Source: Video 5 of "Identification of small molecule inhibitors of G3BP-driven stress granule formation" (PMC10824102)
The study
The authors designed small molecules to bind a pocket in the NTF2L domain of G3BP1/2, RNA-binding proteins central to stress granules (cytoplasmic RNA-protein assemblies). They test what the compounds do in vitro and in stressed cells. Mirror-image versions (enantiomers) serve as negative controls.

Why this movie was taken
It follows TDP-43, a protein linked to neurological disease, together with G3BP1 in living cells. It is the control-compound movie, paired with one using the test compound G3Ib. Human U2OS cells, CRISPR-modified so that endogenous proteins are tagged, were preincubated with 50 µM G3Ib′ (the control enantiomer; about 20 min in the methods), then exposed to 250 µM sodium arsenite, an oxidative stressor. Left panel: mRuby3-G3BP1 (red). Right panel: GFP-TDP-43 (green), same field. Spinning disk confocal, 60× objective, one image per minute; printed clock 0 to 30 min, with imaging begun immediately after arsenite was added. No scale bar visible.

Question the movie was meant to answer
Where are G3BP1 and TDP-43 in the cells during arsenite exposure with the control compound, and does the distribution of either change, when and where?

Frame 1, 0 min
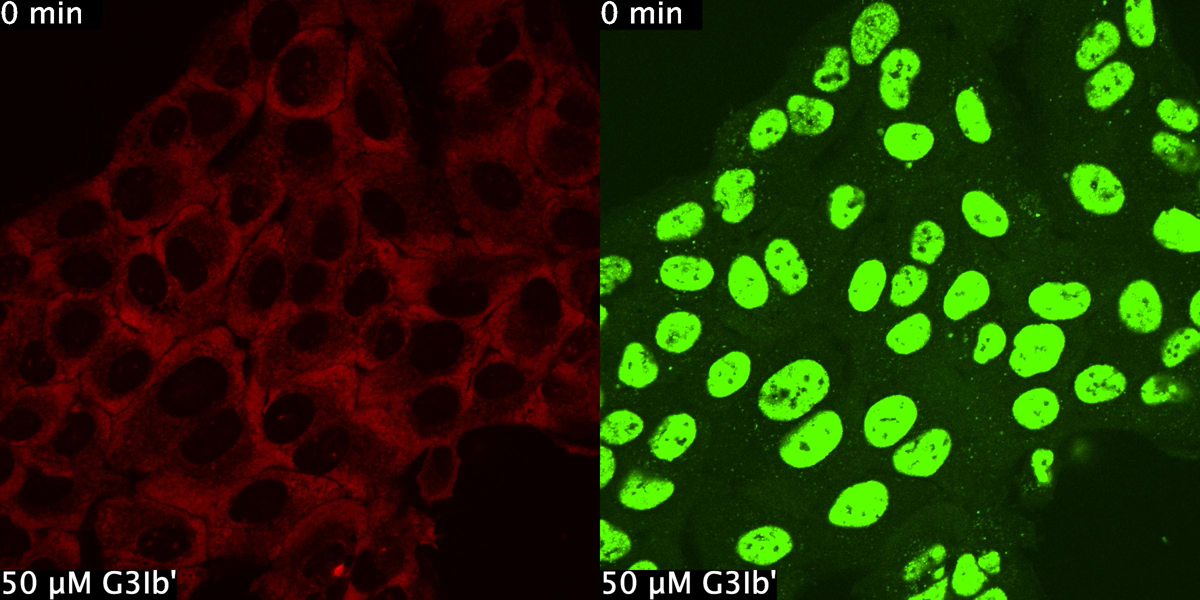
These U2OS cells carry two RNA-binding proteins at their endogenous loci, and at 0 min the proteins occupy separate compartments. G3BP1 works in the cytoplasm: it dimerises through its NTF2L domain, which also docks partners such as Caprin1 and USP10, and binds RNA through its C-terminal region. From other work, arsenite activates the kinase HRI, eIF2α is phosphorylated and initiation stalls; as ribosomes run off, the exposed mRNA binds G3BP1 and condenses with it into stress granules. TDP-43 shuttles but resides mainly in the nucleus, where it regulates splicing and RNA processing; stress can cluster it there or draw some into the cytoplasm.

The experiment asks whether arsenite relocates either protein when the NTF2L pocket faces only the inactive enantiomer, so a normal stress response would be expected.

The cells still look unstressed. G3BP1 is spread through the cytoplasm with no general granule formation; one bright spot at the culture's lower edge is an exception, perhaps an unhealthy cell. G3BP1 is largely excluded from nuclei, but about a quarter of them contain a small focus or short streak of it, possibly a nuclear body or a fold of the envelope. TDP-43 fills the nuclei around dark gaps, probably nucleoli, with a weak cytoplasmic pool and scattered tiny puncta that therefore predate any arsenite response. Much of the nuclear signal is saturated, so fine clustering there could be hidden.

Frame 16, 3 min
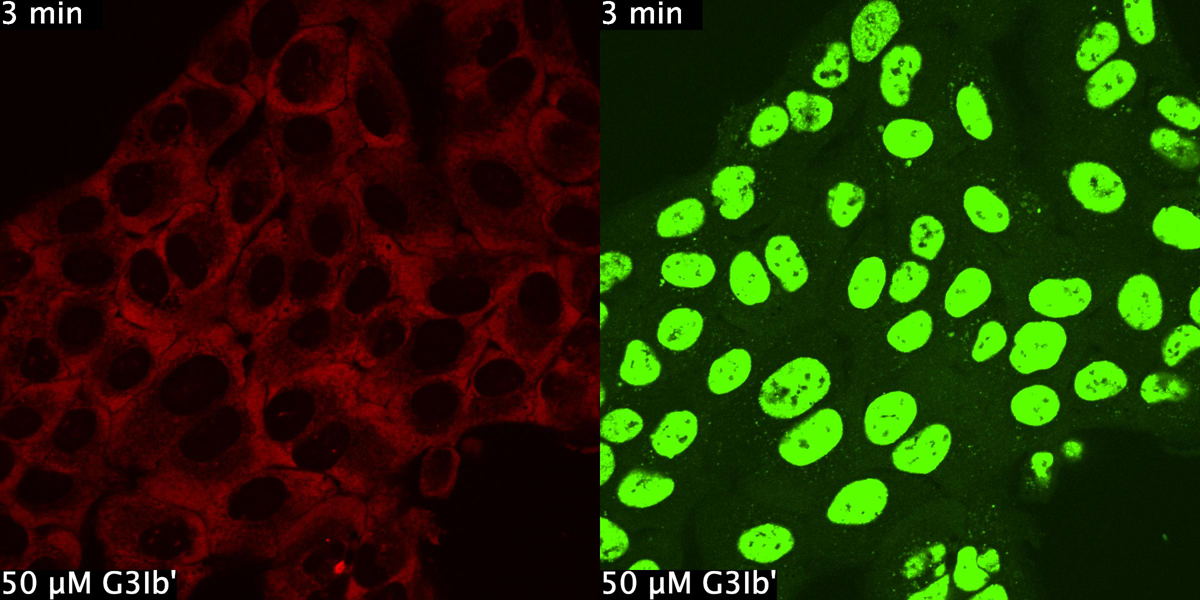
The cells are still in the lag before any visible stress response. Through 3 min G3BP1 stays dispersed in the cytoplasm and excluded from nuclei, with no new granules, and TDP-43 stays nuclear; its cytoplasmic puncta persist without clearly multiplying.

A lag is expected. From other work, arsenite must enter, attack protein thiols and activate HRI before eIF2α phosphorylation limits initiation. Ribosomes already on mRNA then need a minute or more to run off. Condensation is also a threshold process: G3BP1 can look uniform while free mRNA accumulates, until there is enough to cross-link it into a network. Those early steps may be under way, but neither tag reports them.

The even G3BP1 also suggests that the control enantiomer does not trigger granules by itself. The TDP-43-positive body sharpening in the cell-free gap is probably a loose cell or fragment moving into focus, not exported TDP-43.

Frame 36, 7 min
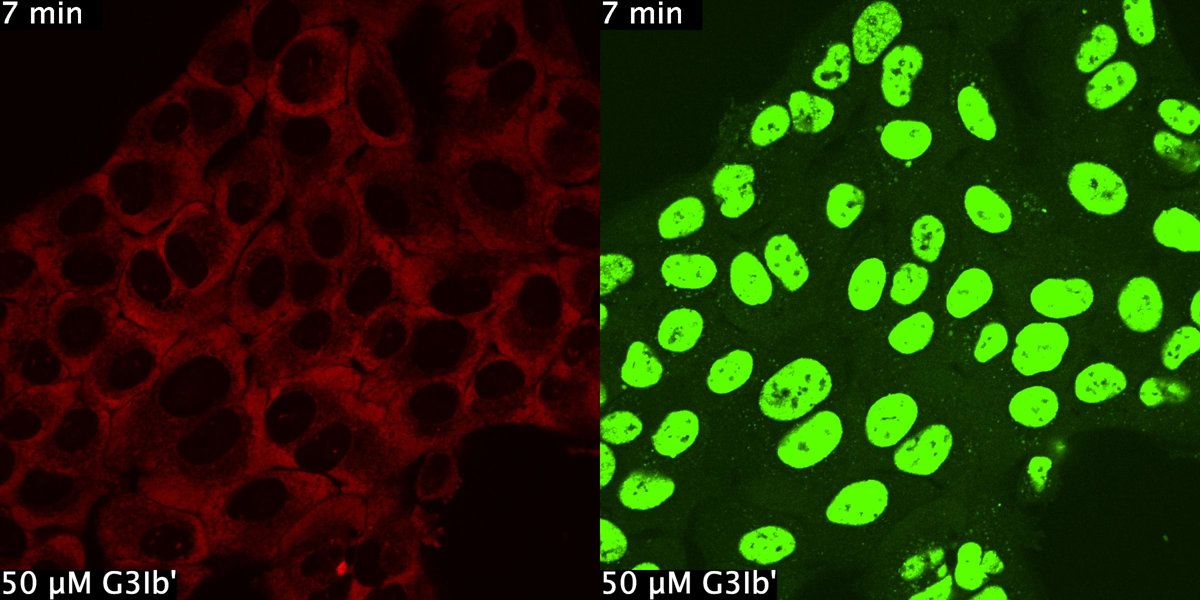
The cells remain in the lag phase at 7 min. G3BP1 is still spread through the cytoplasm, with no new granules in any cell I can follow. TDP-43 stays nuclear, with no visible rise in its cytoplasmic pool, and its sparse puncta persist without gathering into new structures.

Seven minutes without condensation does not mean the inactive enantiomer is blocking it. In the study's companion dose series, at twice this arsenite dose and in a different reporter line, granules appear only at about 6 to 8 min, with or without G3Ib′, so a longer lag at the lower dose is unsurprising: HRI activation and polysome run-off must come first. G3BP1 is probably still below its condensation threshold, with too little ribosome-free mRNA to link its dimers into a network. Assemblies too small to resolve could already exist. Unchanged TDP-43 likewise gives no sign of early export, though saturation still hides nuclear rearrangement.

The TDP-43-positive body at the cell-free gap fades by 5 min and partly returns by 7 min, which supports a loose fragment drifting through focus.

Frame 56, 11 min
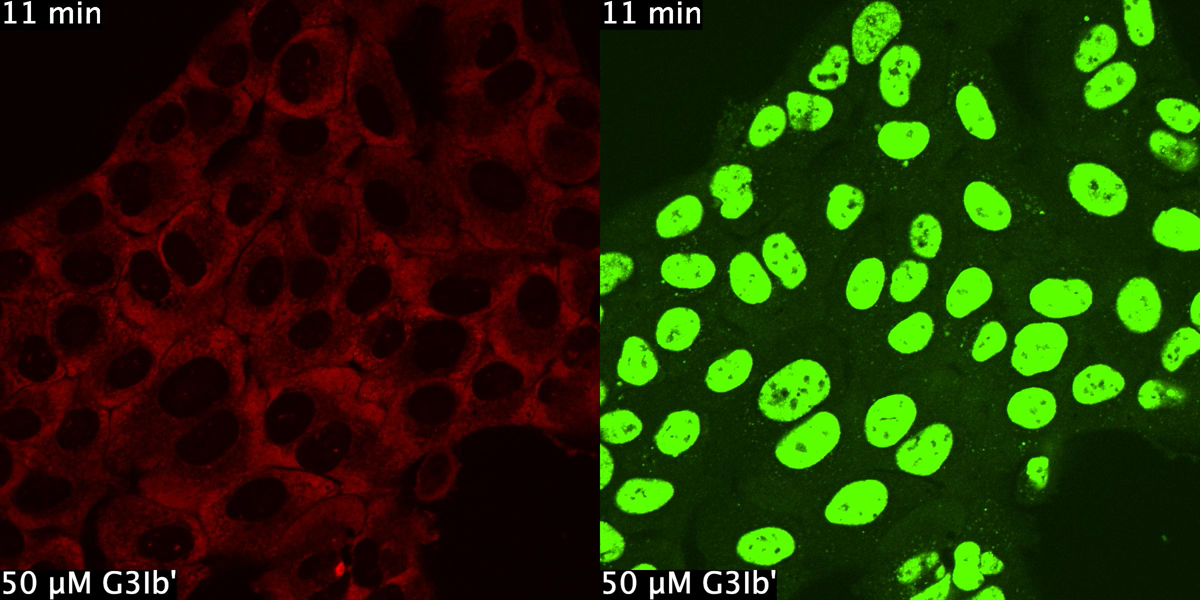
The cells may be nearing the condensation threshold, but they have not clearly crossed it. By 11 min G3BP1 is still mostly dispersed in the cytoplasm, though it looks slightly grainier in a few cells near the middle of the sheet. The change is faint, some speckling was there at 7 min and bright cytoplasmic foci are no more numerous than at the start, so I would call it possible nucleation, not granule onset. If it is real, G3BP1 dimers are probably starting to link ribosome-free mRNA into small clusters, which should then brighten and fuse while the surrounding pool drains. A slight focus shift could give the same texture.

The nuclei may be changing at the same time. Small G3BP1 foci, present in about 13 nuclei at 7 min, are detectable in about 21 at 11 min. They are too dim for me to say whether they are nuclear bodies or cytoplasm in envelope folds.

TDP-43 gives no clear matching signal. It stays nuclear, and its cytoplasmic puncta neither multiply nor grow, so they show no sign of seeding G3BP1 assembly. The dark nuclear gaps largely persist, with small differences that fit nuclei shifting through the optical plane; saturation still hides finer reorganisation.

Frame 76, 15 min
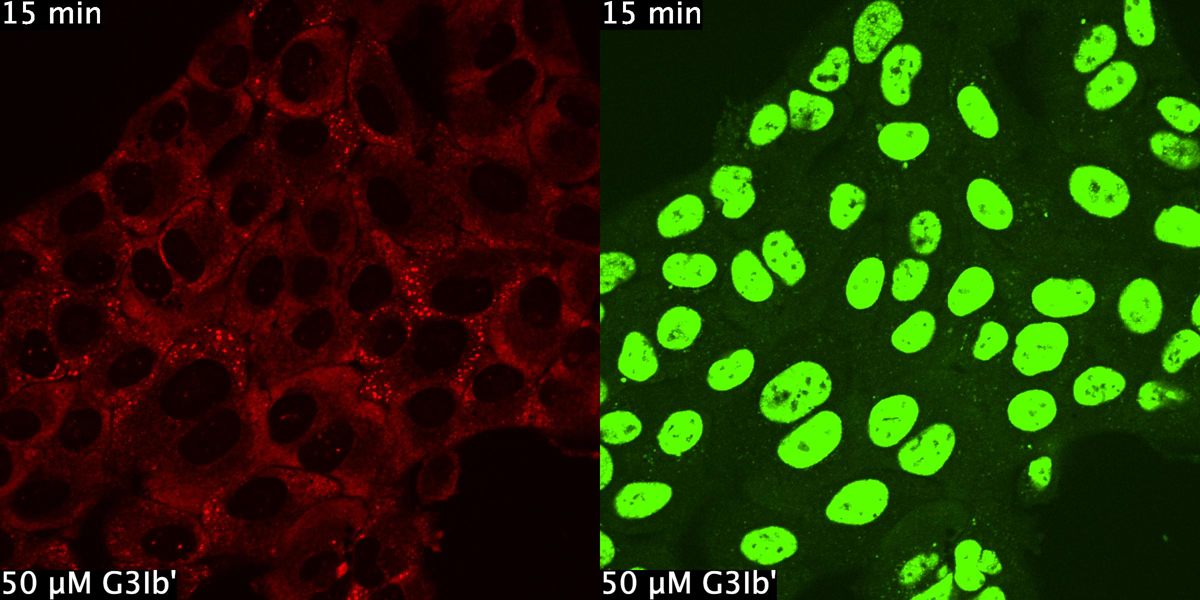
The cells have now crossed the condensation threshold, and G3BP1 is assembling into stress granules. Bright cytoplasmic foci first exceed their starting number at 12 min, in a few cells in the middle of the sheet. They sharpen and multiply through 13 and 14 min, reaching about five times the starting number by 15 min, when roughly half the cells hold granules. The abrupt rise after a long lag fits G3BP1 dimers cross-linking ribosome-free mRNA once enough has accumulated, and the inactive enantiomer evidently does not prevent this.

Onset is asynchronous: neighbours sharing the same medium still have diffuse G3BP1, and even granule-bearing cells keep a dispersed pool. Cells that began with more G3BP1 do not clearly start earlier, so arsenite uptake, antioxidant capacity or the strength of the translation block is probably the more important difference.

G3BP1 foci inside nuclei also increase and are now in about half of the nuclei.

TDP-43 stays overwhelmingly nuclear and its cytoplasmic puncta are no more numerous, but by 14 to 15 min about a fifth of them sit on G3BP1 foci, roughly twice the chance rate. A little TDP-43 therefore seems to join the granules within a few minutes of their formation, probably through shared RNA.

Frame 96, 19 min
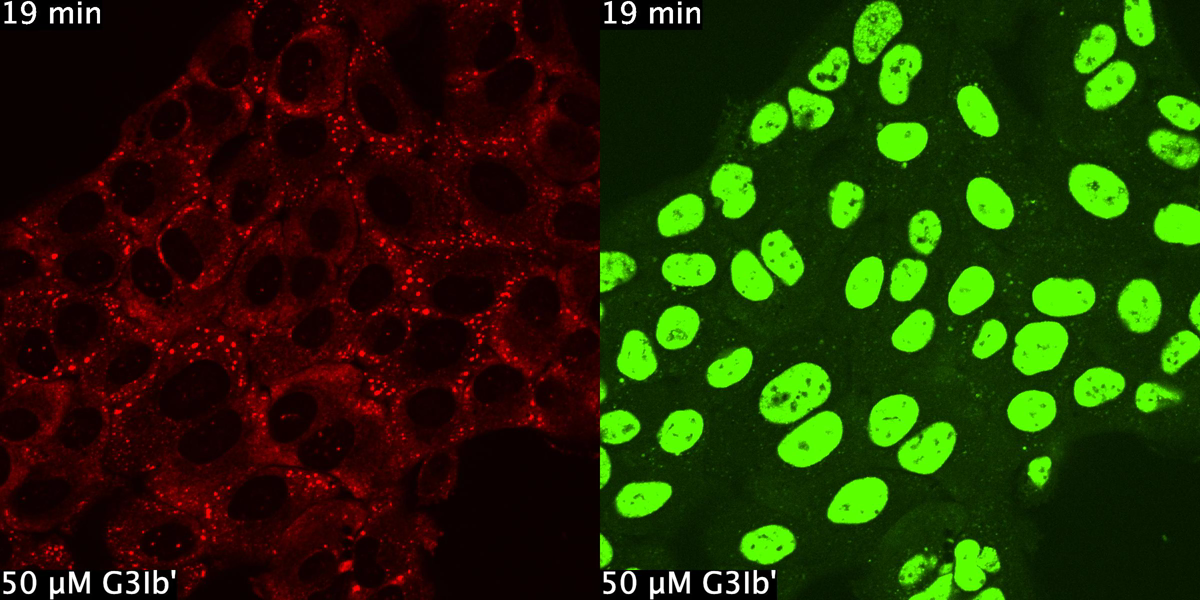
The cells are in the main wave of granule nucleation, and early granules are already growing. Between 15 and 19 min the number of bright G3BP1 foci nearly doubles across the sheet while each becomes only modestly larger, and the haze between them begins to dim, as expected if G3BP1 and newly ribosome-free mRNA drain from the dispersed pool into the condensates. About nine in ten cells have granules by 19 min. Some growth is probably fusion, since small granules in other work merge on contact, but one image per minute does not let me follow individual mergers. Cells that lagged at 15 min, including some toward the right side of the sheet, acquire granules by 17 to 19 min; one near the lower middle runs about 4 min behind the rest.

Between two closely apposed nuclei, the thin strip of G3BP1-rich cytoplasm present from the start brightens sharply at 16 to 17 min, as granules appear around it. It is probably condensing within that confined space.

TDP-43 stays overwhelmingly nuclear, but its recruitment is now clear: by 19 min about 44% of its cytoplasmic puncta lie on G3BP1 granules, against about 18% expected by chance. Its nuclear pool need not have moved, because the existing cytoplasmic pool could supply so little protein.

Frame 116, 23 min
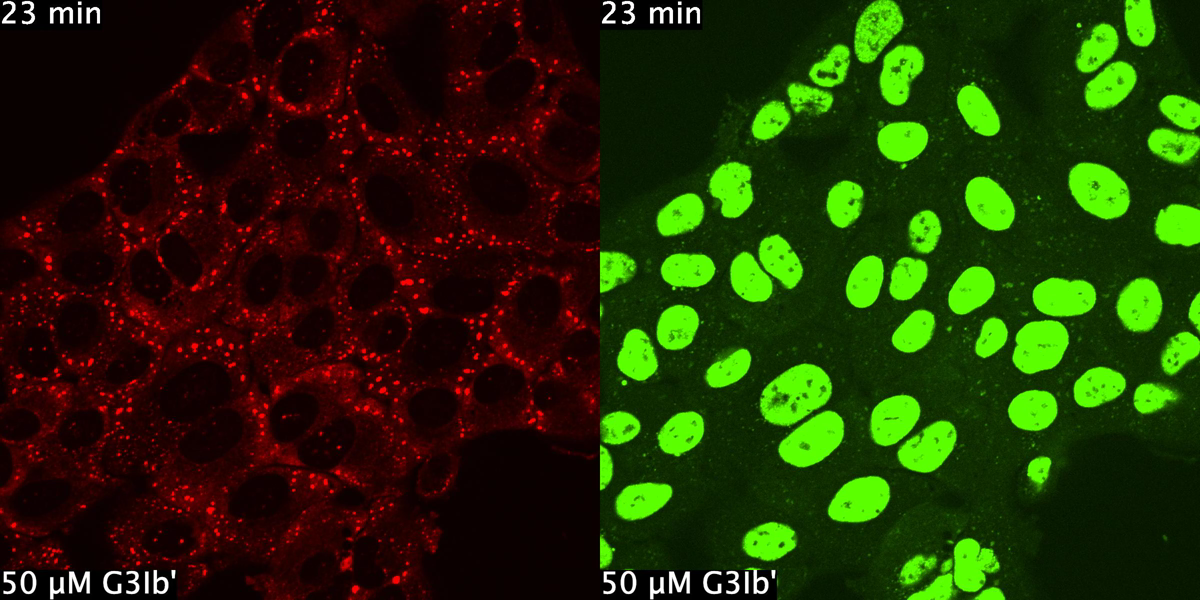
The stress response is now nearly sheet-wide, and granule growth is overtaking nucleation. From 19 to 23 min G3BP1 granules become larger and brighter while the surrounding haze thins, with a smaller gain in number than before. The lower-middle cells that lagged acquire distinct foci. They still hold more dispersed G3BP1 than their neighbours, but they began with more. Continued recruitment of G3BP1 and mRNA, plus probable fusion, would explain this gradual coarsening.

TDP-43 remains overwhelmingly nuclear, but its cytoplasmic puncta have become more numerous, and more than half now coincide with G3BP1 granules, about three times the chance rate. These soft patches, unlike most of the puncta present from the start, are TDP-43 recruited to stress granules, probably through shared RNA and from the small cytoplasmic pool; they do not show net nuclear export.

Near the upper-left edge, a narrow gap between neighbouring cells that was there from the start abruptly doubles in area between 21 and 22 min and then stays open. A smaller gap opens between cells near the lower middle over 19 to 23 min. Neighbours are therefore pulling apart, perhaps through stress-induced contraction or weakened adhesion.

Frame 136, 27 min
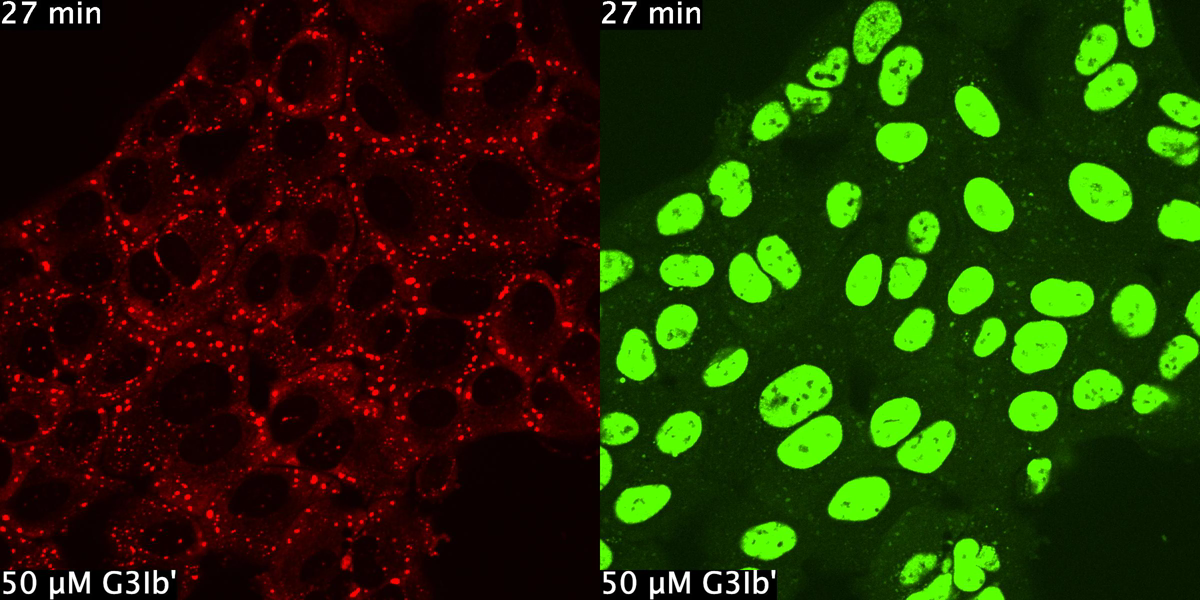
The cells are in the coarsening phase of the stress response. Between 23 and 27 min G3BP1 granules become slightly larger and more sharply set off as the dispersed pool thins further, while their number stays level, so there is no new nucleation wave. Continued capture of G3BP1 and mRNA plus fusion probably drives this. The lower-middle cells now have plentiful granules and stand out mainly because they started with more G3BP1. The bar between the two apposed nuclei brightens a little more and becomes shorter and more compact, probably condensate confined in the narrow strip of cytoplasm and so moulded by it.

TDP-43's soft cytoplasmic patches persist, and about two-thirds now coincide with G3BP1 granules, against a fifth expected by chance. This fits continued minor recruitment into granules that G3BP1 has built. The nuclei remain saturated, so a small nuclear loss would go unseen, but no major redistribution occurs.

The sheet keeps loosening: a second gap lacking both proteins opens abruptly near the lower middle between 25 and 26 min, and another toward the right side of the sheet at about 24 to 26 min, perhaps from stress-induced contraction or weakened adhesion.

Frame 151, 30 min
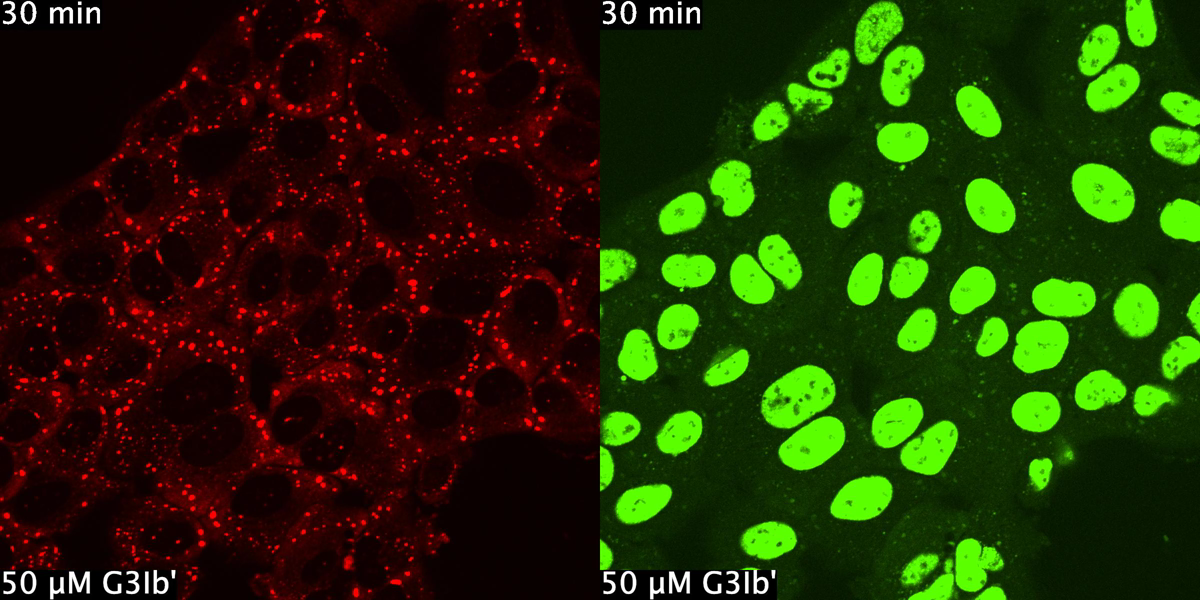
The cells end the movie in slow coarsening, with no sign of granule disassembly. From 27 to 30 min G3BP1 granules grow only slightly as the haze between them thins a little more, and most keep their places. Much G3BP1 is still dispersed: only about a third of the cytoplasmic signal lies in granules, though out-of-focus light makes this a rough figure. Assembly is therefore probably slowing because little more ribosome-free mRNA becomes available or because granules and pool approach balance, not because G3BP1 has run out. With arsenite still present, translation is presumably still blocked, so little mRNA would return to ribosomes and release the network. The bar between the two apposed nuclei persists.

G3BP1 foci inside nuclei have risen to about four times their starting number and occur in well over half of the nuclei, so this slower change accompanies the cytoplasmic one throughout.

About two-thirds of TDP-43's cytoplasmic puncta remain on G3BP1 granules, while the nuclei keep their saturated signal. With the control enantiomer, then, G3BP1 condenses from about 12 min, and a little TDP-43 joins within a few minutes and accumulates, without visible nuclear depletion.

The TDP-43-positive body at the cell-free gap returns at 29 to 30 min, again fitting a loose fragment drifting through focus.

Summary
Arsenite is known to activate HRI, which phosphorylates eIF2α and stalls initiation. Ribosomes then run off, and the exposed mRNA is cross-linked by G3BP1 dimers into stress granules. This movie shows the condensation, not the upstream steps. From 0 to about 11 min, G3BP1 stayed dispersed in the cytoplasm, with only doubtful graininess at the end, consistent with a threshold being approached. Bright foci first rose above baseline in a few cells at 12 min; by 15 min about half the cells held granules, and by 19 min about nine in ten. Nucleation dominated until about 19 min. Granules then mainly enlarged and brightened, their number levelling off by about 23 min, as the dispersed pool thinned by roughly a quarter; they did not disassemble. TDP-43 stayed overwhelmingly nuclear. Sparse cytoplasmic puncta predated the response, but from 14 to 15 min puncta coincided with G3BP1 foci more often than chance, and by 27 to 30 min about two-thirds did, showing early, minor and growing recruitment. Two slower changes accompanied this: G3BP1 foci multiplied inside nuclei, and gaps between neighbouring cells widened from about 19 min.

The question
With the control enantiomer, G3BP1 changes clearly: it is diffuse in the cytoplasm at 0 and 7 min, forms granules from about 12 min (obvious at 15) and is granular in nearly every cell at 23 and 30 min, although only about a third of its cytoplasmic signal is in granules even then. TDP-43 remains mainly nuclear throughout, while part of its weak cytoplasmic signal gathers on G3BP1 granules: 22% of puncta at 15 min, 44% at 19, 57% at 23 and 66% at 30, against 13 to 20% by chance. The movie answers fully for G3BP1 and for cytoplasmic TDP-43, but saturated nuclei hide small nuclear losses. It shows that G3Ib′ does not prevent granule assembly. It has no no-compound panel, but in the companion dose series (500 µM arsenite, G3BP1-GFP cells) granules rise at about the same time with 0 and 50 µM G3Ib′, which argues against a large delay. In the paired G3Ib movie, cytoplasmic G3BP1 stays largely diffuse to 30 min.

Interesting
1. Granule onset differs by up to about 10 min between cells in one sheet. I am confident of this. Starting G3BP1 brightness did not clearly predict onset; instead it predicted how much dispersed G3BP1 remained, so the hazy lower-middle cells mostly began with more. Arsenite uptake or the strength of eIF2α phosphorylation could explain the timing. Test: stain the same cells for phospho-eIF2α and compare with onset time.

2. G3BP1 foci inside nuclei rise about fourfold, from roughly a quarter to more than half of the nuclei. They also rise in the paired G3Ib movie, where cytoplasmic granules are largely absent, so they are unlikely to be granules lying over the nucleus. They could be nuclear RNA-protein bodies, cytoplasm in envelope folds, or a tag artefact. Test: z-stacks with a lamin marker and antibody staining of untagged G3BP1.

3. A thin G3BP1-rich strip between two closely apposed nuclei is there from the start, brightens at 16 to 17 min with granule onset and tightens into a bar by 27 to 30 min. Its cause is not shown; condensate may be moulded by the narrow cytoplasm. Test: z-stacks with a nuclear-envelope marker, plus photobleaching to see whether it exchanges like round granules.

4. TDP-43-poor nuclear gaps shrink from about 7% to 3% of nuclear area. Much of this precedes granules and a similar trend occurs with G3Ib, so it does not depend on granules; brightness, focus and saturation could mimic it. Test: unsaturated z-stacks with a nucleolar marker, with and without arsenite.

